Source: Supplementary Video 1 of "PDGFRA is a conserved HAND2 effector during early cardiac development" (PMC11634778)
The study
The authors make several zebrafish mutants of hand2, a gene for a transcription factor with roles in early heart development, and study how the protein works. One mutant, hand2 FLD, lacks the whole hand2 locus.

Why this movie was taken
To follow hand2 reporter-expressing cells in a living embryo. This embryo is hand2 FLD +/+ (wild type at hand2); a second movie shows a mutant sibling. Blue is TgBAC(hand2:EGFP), which labels cells expressing the hand2 reporter and is active in multiple tissues. Magenta is Tg(kdrl:mCherry), which the paper uses to mark endothelial cells. There is one panel with both colours overlaid. Imaging was by lightsheet, with the embryo in its chorion in 0.5% agarose at 28.5 °C, without anaesthetic; stacks from four angles were processed as z projections. The movie covers 16 to 24 hours post fertilization. The frame interval is not stated, and the first and last frames show no clock or scale bar.

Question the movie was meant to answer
Where are the hand2 reporter-expressing cells over this period, what do they do, and how do they relate to the kdrl-labelled cells?

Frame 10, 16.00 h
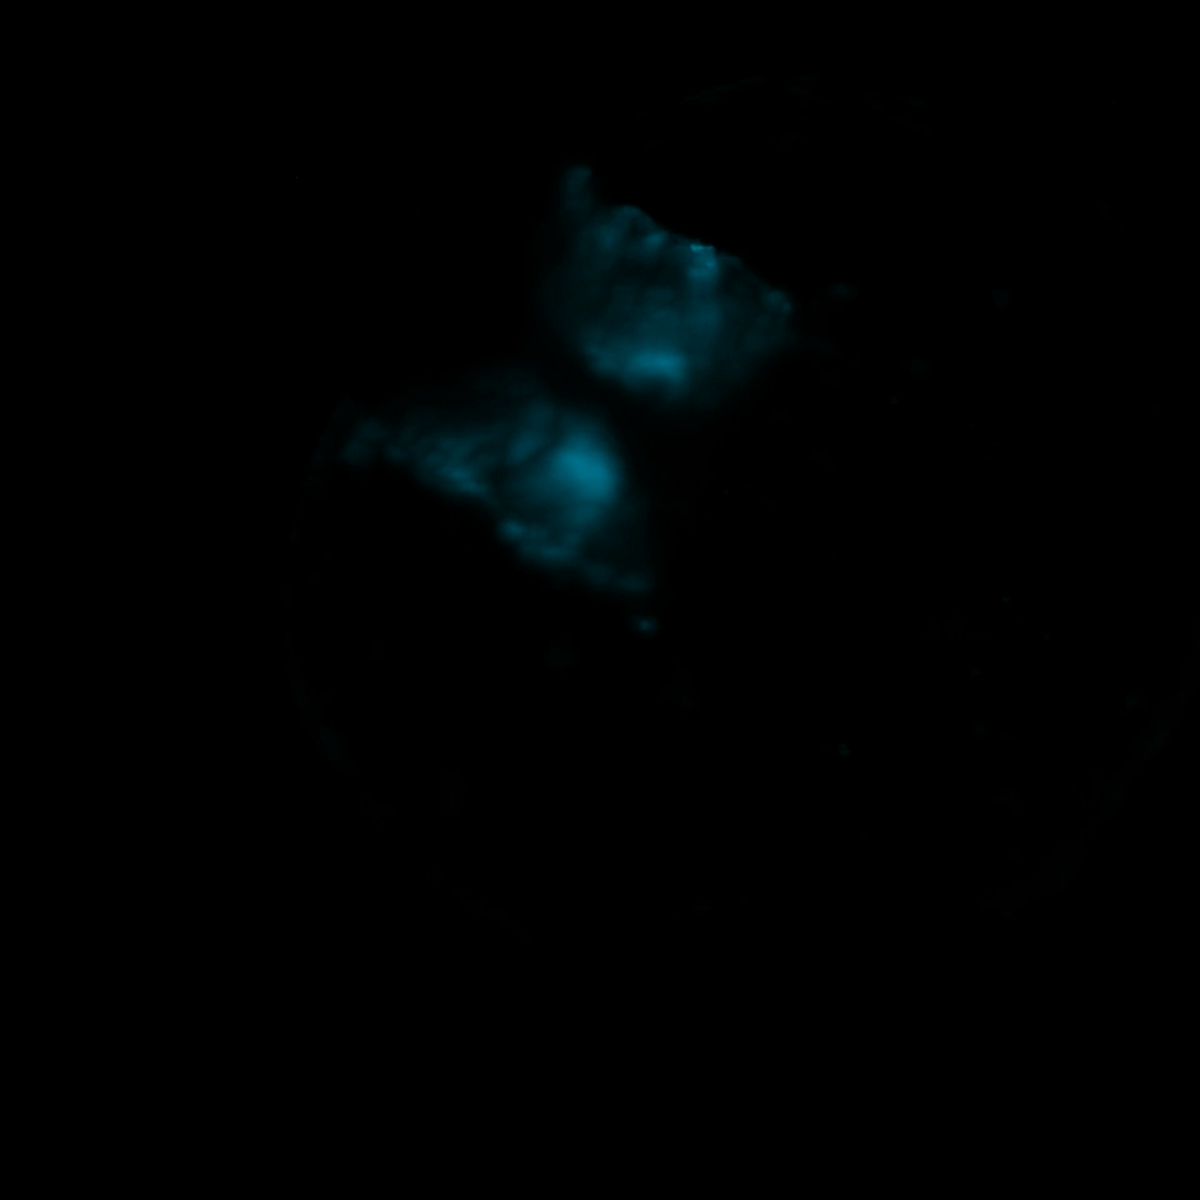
The hand2 reporter-expressing cells form two separate sheets on either side of the embryonic midline, most likely the left and right anterior lateral plate mesoderm. From other zebrafish work, this mesoderm supplies heart muscle precursors, along with pericardial and pectoral fin precursors. Between about 15 and 20 hours, the cardiac precursors normally move medially as cohesive epithelia over the endoderm and meet to form the cardiac cone, where endocardial precursors have already gathered (PMC10560569). Hand2 is known to promote cardiac precursor formation and their normal assembly. This embryo carries normal hand2, so it sets the reference course for the mutant sibling.

Each sheet shortens and broadens while the gap between them narrows to a slim reporter-free strip, which fits the start of medial migration, although embryo rotation may foreshorten the sheets. The strongest EGFP lies close to the gap, probably dense or thickened cardiac mesoderm, although overlapping cells in the projection would also raise the signal. The outer margins are ragged, with a few detached cells nearby, suggesting a looser lateral population; lateral hand2 cells are known to spread over the yolk as mesothelial and pericardial precursors (PMC8967825).

Only EGFP is displayed in this sequence, so the relation to endothelial cells cannot be judged. If its 56 frames span 16 to 24 h evenly, about 8.7 min each, this frame is nearer 17.3 hpf than its label.

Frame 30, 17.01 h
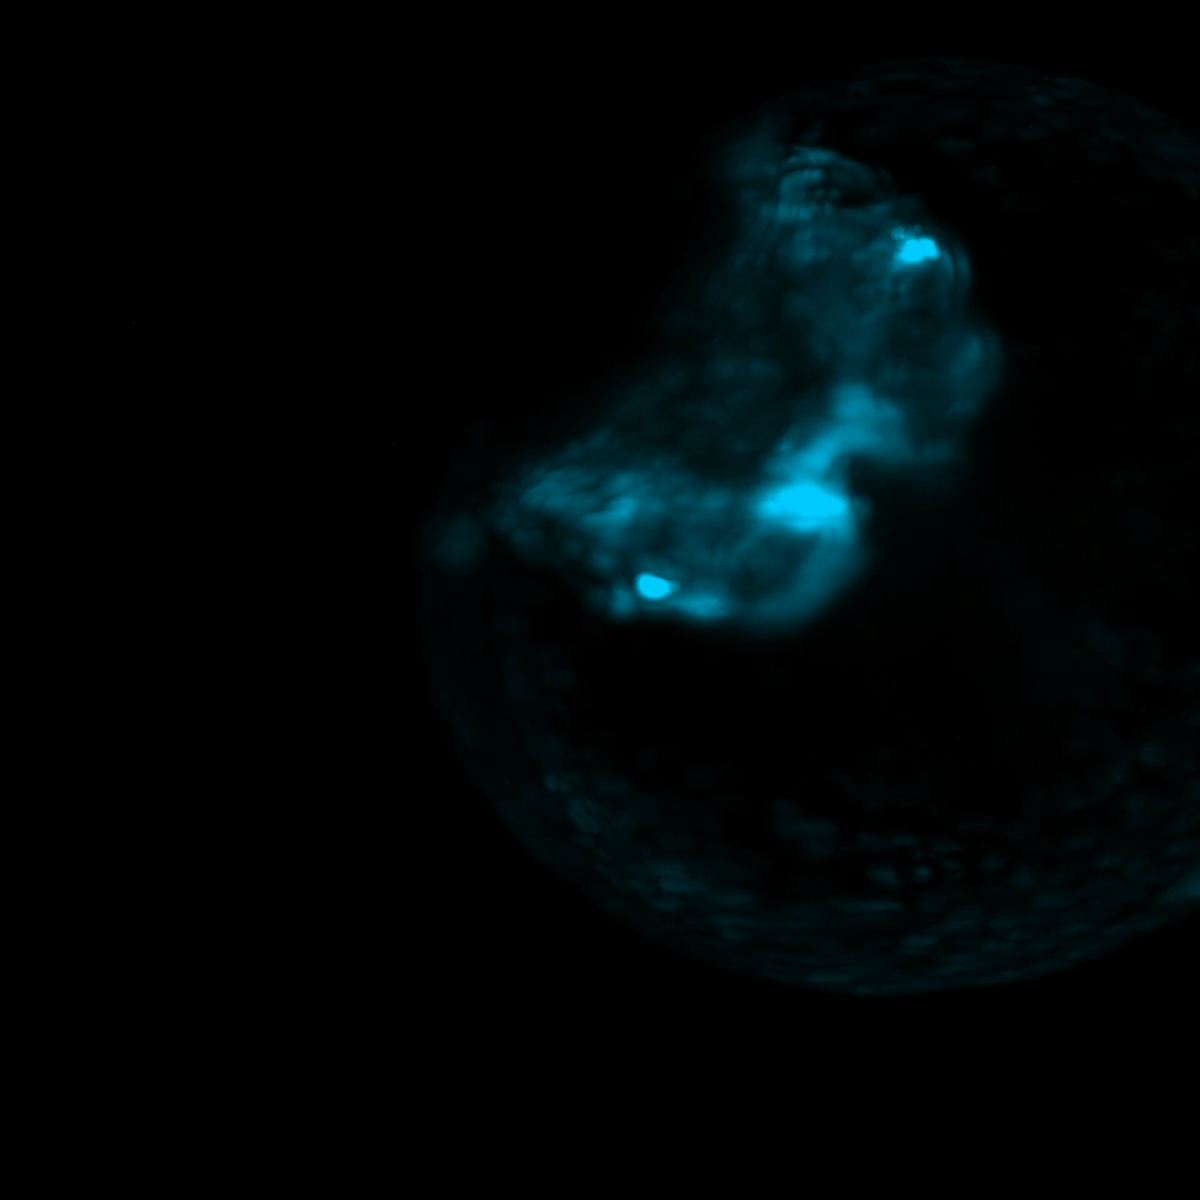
The left and right hand2 reporter-expressing sheets converge on the midline and join, consistent with medial migration of the cardiac precursors. The gap closes first at one level: a faint EGFP-positive bridge appears at about 17.8 to 18.2 hpf on the rescaled clock, and by about 20.2 hpf, at this frame, it has become a compact, intense junction. A notch remains on one side of the bridge. In zebrafish the heart fields first touch at their posterior ends near 18 hpf and at their anterior ends near 20 hpf (PMC5374395), so the still-open notch probably faces the head. The embryo also shifts and turns in its chorion, so some of the approach may be apparent, and overlap in projection could mimic contact.

EGFP rises overall, probably as reporter protein accumulates, with cell crowding adding to the signal at the junction. Fainter reporter-positive tissue also fills in between the sheets beside the bridge, opposite the notch and so probably trunk-ward of it. A small bright focus persists at each lateral margin, perhaps dense lateral mesoderm viewed edge-on. Only EGFP is displayed, so the endocardial contribution cannot be seen.

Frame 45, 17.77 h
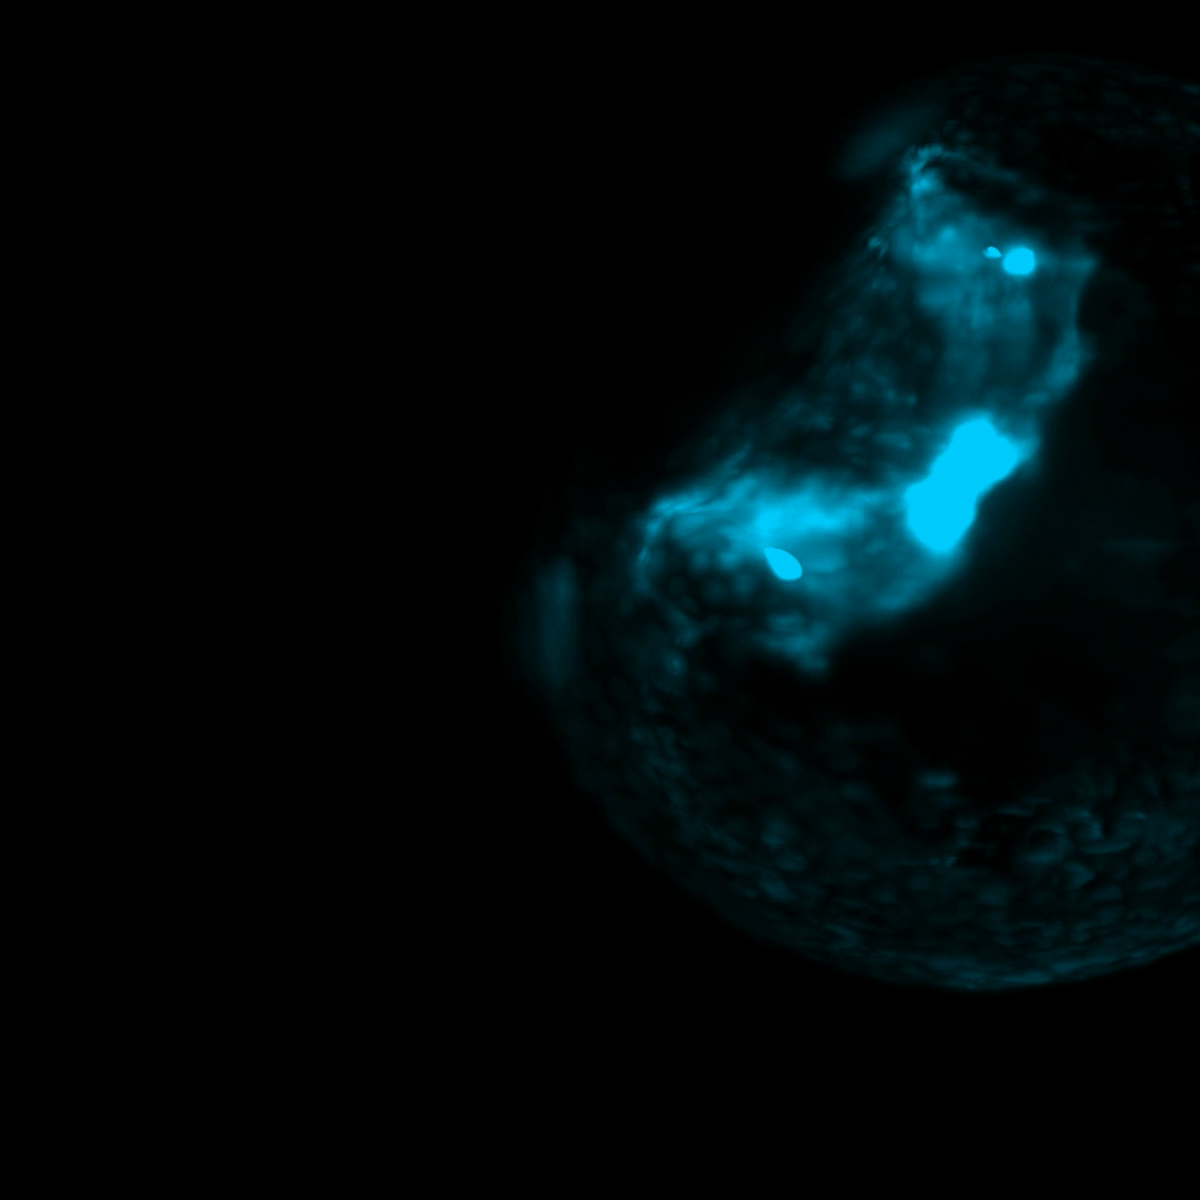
The cardiac precursors are consolidating at the midline, as the two reporter-expressing sheets turn their narrow contact into one broad, compact mass. The bridge thickens and the notch beside it fills mostly between about 20.5 and 21.7 hpf on the rescaled clock, leaving only a slight waist where left and right met. This fits posterior contact followed by anterior closure, which in zebrafish completes the cardiac cone (PMC10560569). The initially fainter side becomes as intense as its partner, probably through EGFP accumulation and incoming or stacked cells. Saturated signal could hide a central opening, so a cardiac ring or cone cannot be confirmed or excluded, and embryo rotation may account for some of the notch closure.

The sheets beyond the midline remain extensive and brighten, especially on one side, so many hand2 reporter-expressing cells have not joined the central mass; these may include pericardial and fin precursors. One compact lateral focus now lies within reporter-positive tissue, weakening my edge-on explanation; its identity is uncertain. Only EGFP is displayed, so endothelial cells remain unseen.

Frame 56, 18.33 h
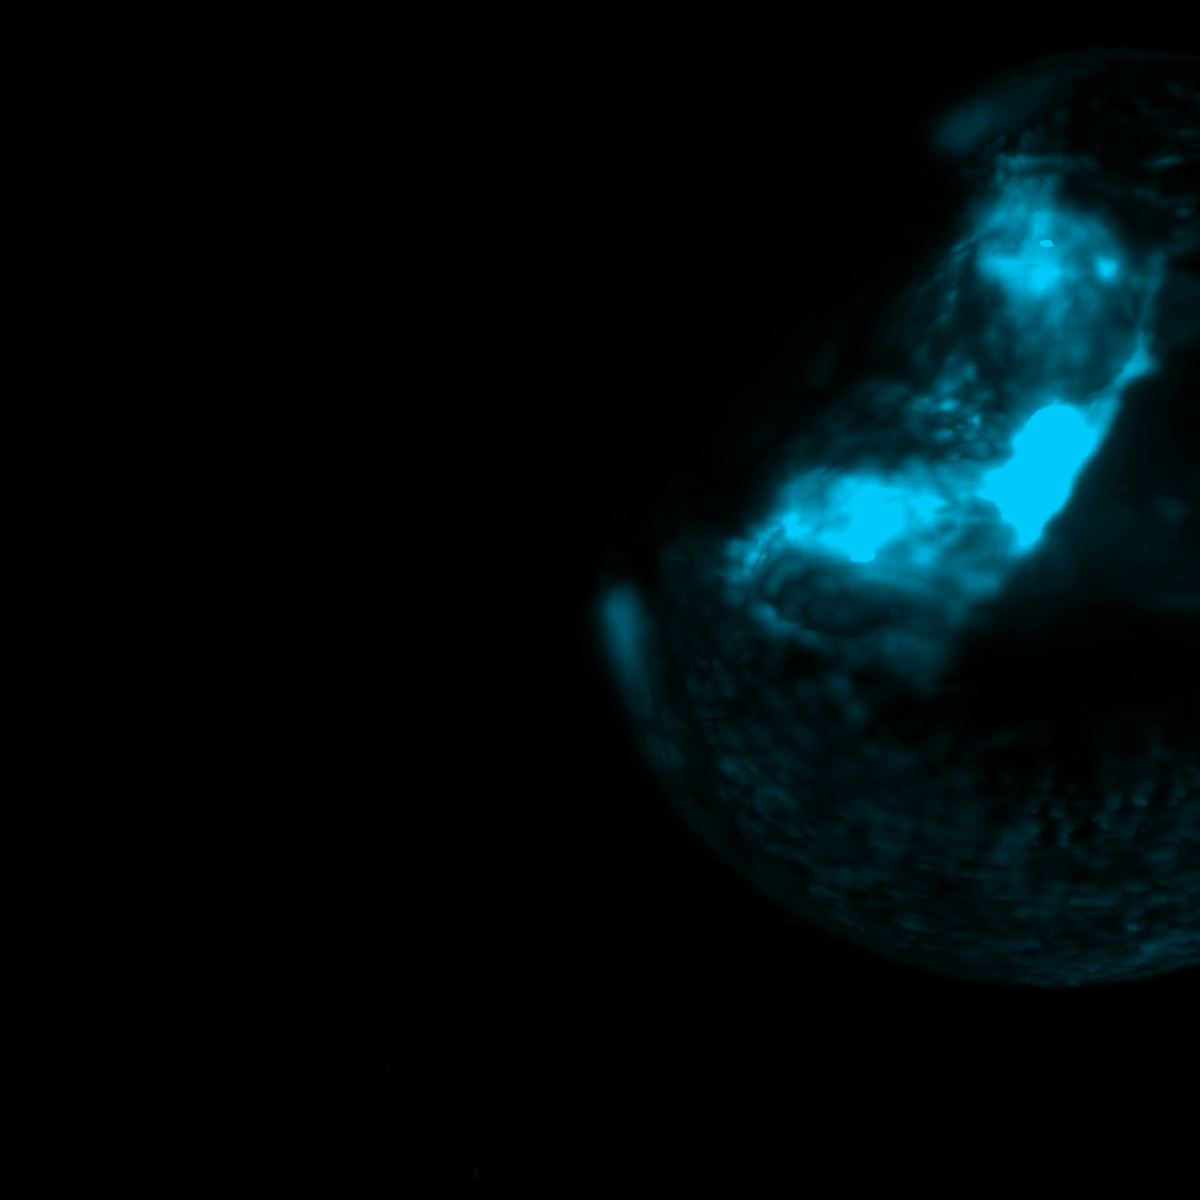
The cardiac precursors have settled into one compact midline mass, while the reporter-expressing mesoderm on both flanks is now gathering. The mass loses its waist by about 23.3 hpf on the rescaled clock and then changes little in outline, so sealing seems to have given way to compaction. Other zebrafish work has the heart tube elongating to the left by 24 hpf (PMC5374395), but no clear elongation shows here, and saturation hides any lumen.

The clearest change is lateral: on each side, diffuse EGFP-positive tissue becomes a dense bright patch, more strongly on one side. Reporter accumulation probably contributes, but the sharper contrast with surrounding tissue also suggests local crowding. The patches lie to the trunk-ward side of the mass and could be pectoral fin or pericardial mesoderm; hand2 reporter cells are known to contribute to fin bud outgrowth and pericardium (PMC8967825). Two blurred reporter-positive streaks, one at each yolk margin, could be deeper, more posterior lateral mesoderm.

On the less bright side, the sheet margin narrows into a strand attached to the mass, perhaps a stretched or edge-on epithelium. Scattered reporter-positive cells become more distinct beside the mass, between the sheets. One lateral focus fades and the other blends into its patch, further weakening my edge-on idea.

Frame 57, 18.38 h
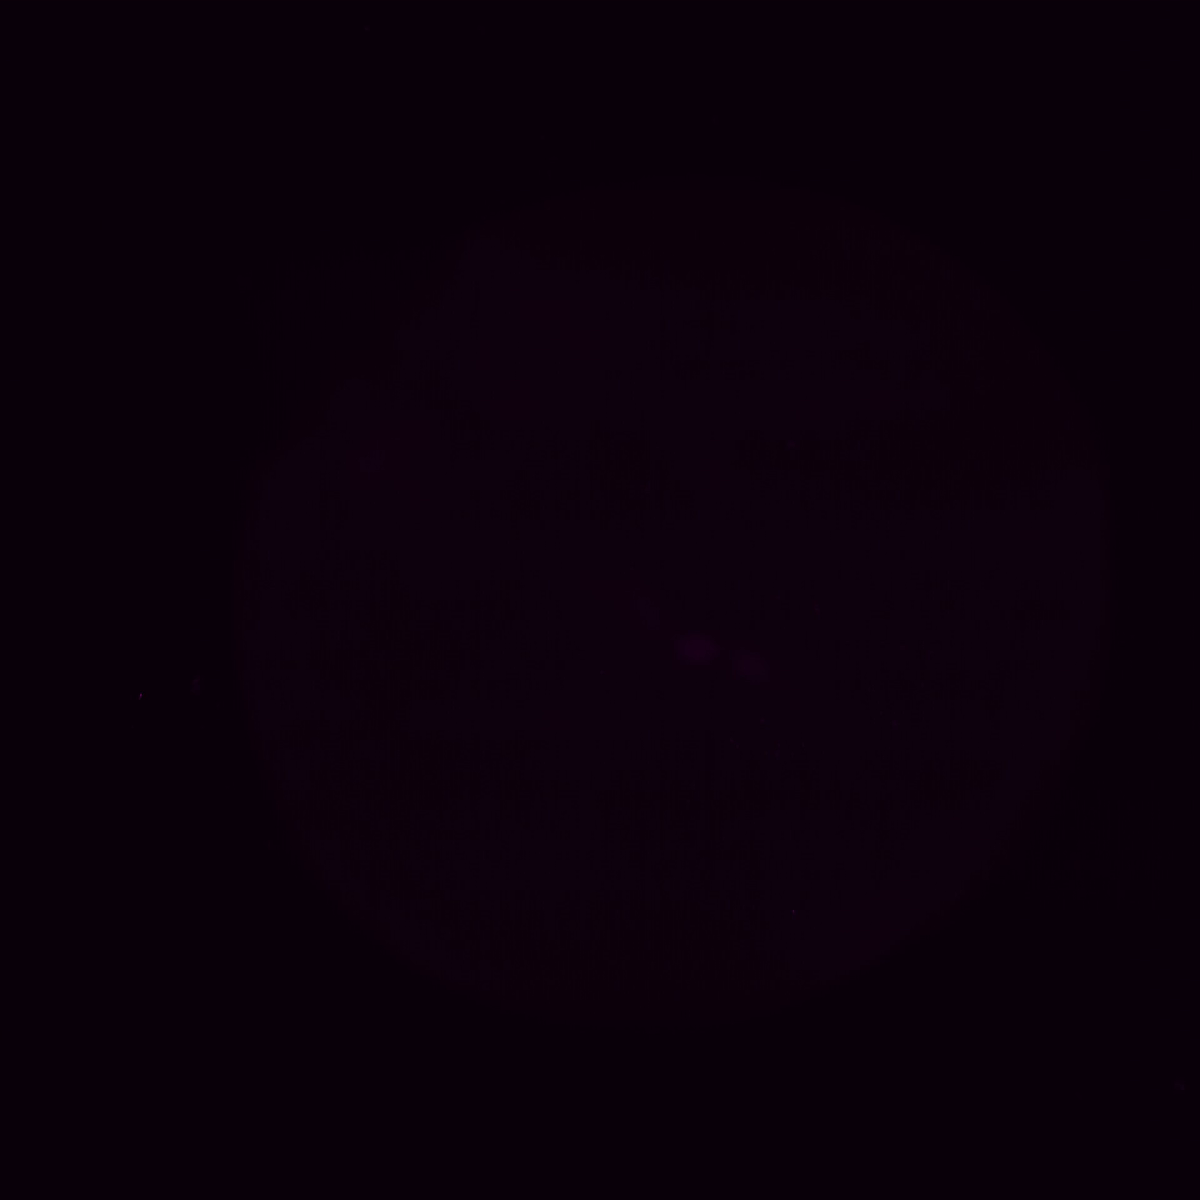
The hand2 cells cannot have lost their EGFP here: EGFP is a stable protein that persists for hours, yet the signal disappears between one frame and the next and the embryo's position jumps with it. The movie has cut to a separate kdrl:mCherry sequence that starts again near 16 hpf, so this is not a response of the heart field.

What remains is extremely weak kdrl:mCherry over yolk and tissue autofluorescence. Three small patches lie in a short row on one side, with fainter ones near one margin of the yolk. They could be early endothelial precursor clusters beginning to accumulate mCherry, but one dim frame cannot exclude autofluorescence. Without displayed EGFP, their relation to the hand2 domain cannot be judged.

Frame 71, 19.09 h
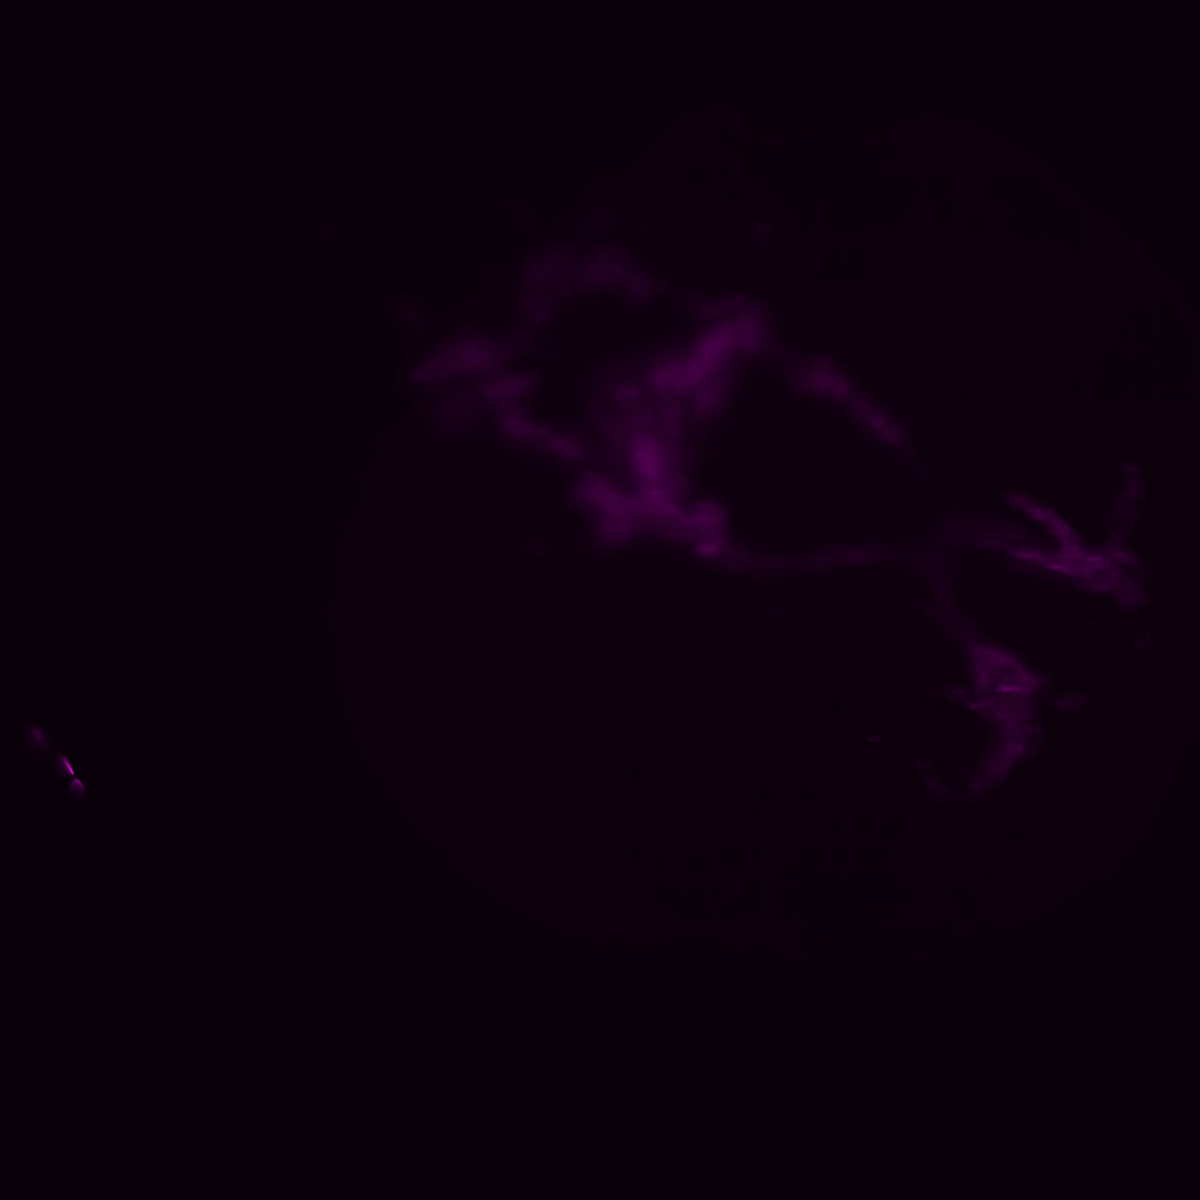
Endothelial cells assemble into a connected vascular network, probably by vasculogenesis, in which scattered angioblasts align into cords before hollowing into vessels. The row of kdrl:mCherry patches becomes a continuous cord, which supports early endothelial clusters over autofluorescence. A fainter partner cord follows on the other side, and the two converge at a junction, while a separate patch beyond it is joined into the network. Two limbs extend from the junction, broaden and gain short projections, suggesting active sprouting. In zebrafish the paired primitive internal carotid arteries extend toward the snout at about this stage and connect with an arterial angioblast cluster on each side, which then sends branches to the optic vesicles (PMC5405983). The cords and limbs are probably these cranial vessels, so the limbs mark the head end, but projection leaves single vessels uncertain.

Late in the interval, a strong band of endothelial cells consolidates between the trunk-ward ends of the cords, with a further pair of clusters beyond it, perhaps lateral dorsal aortae. The band lies at a level where endocardium could gather, but without displayed EGFP its relation to the hand2 cells remains unseen. Maturing mCherry probably makes cords already present more visible, so new signal is not all new growth. This interval spans about 16 to 18 hpf.

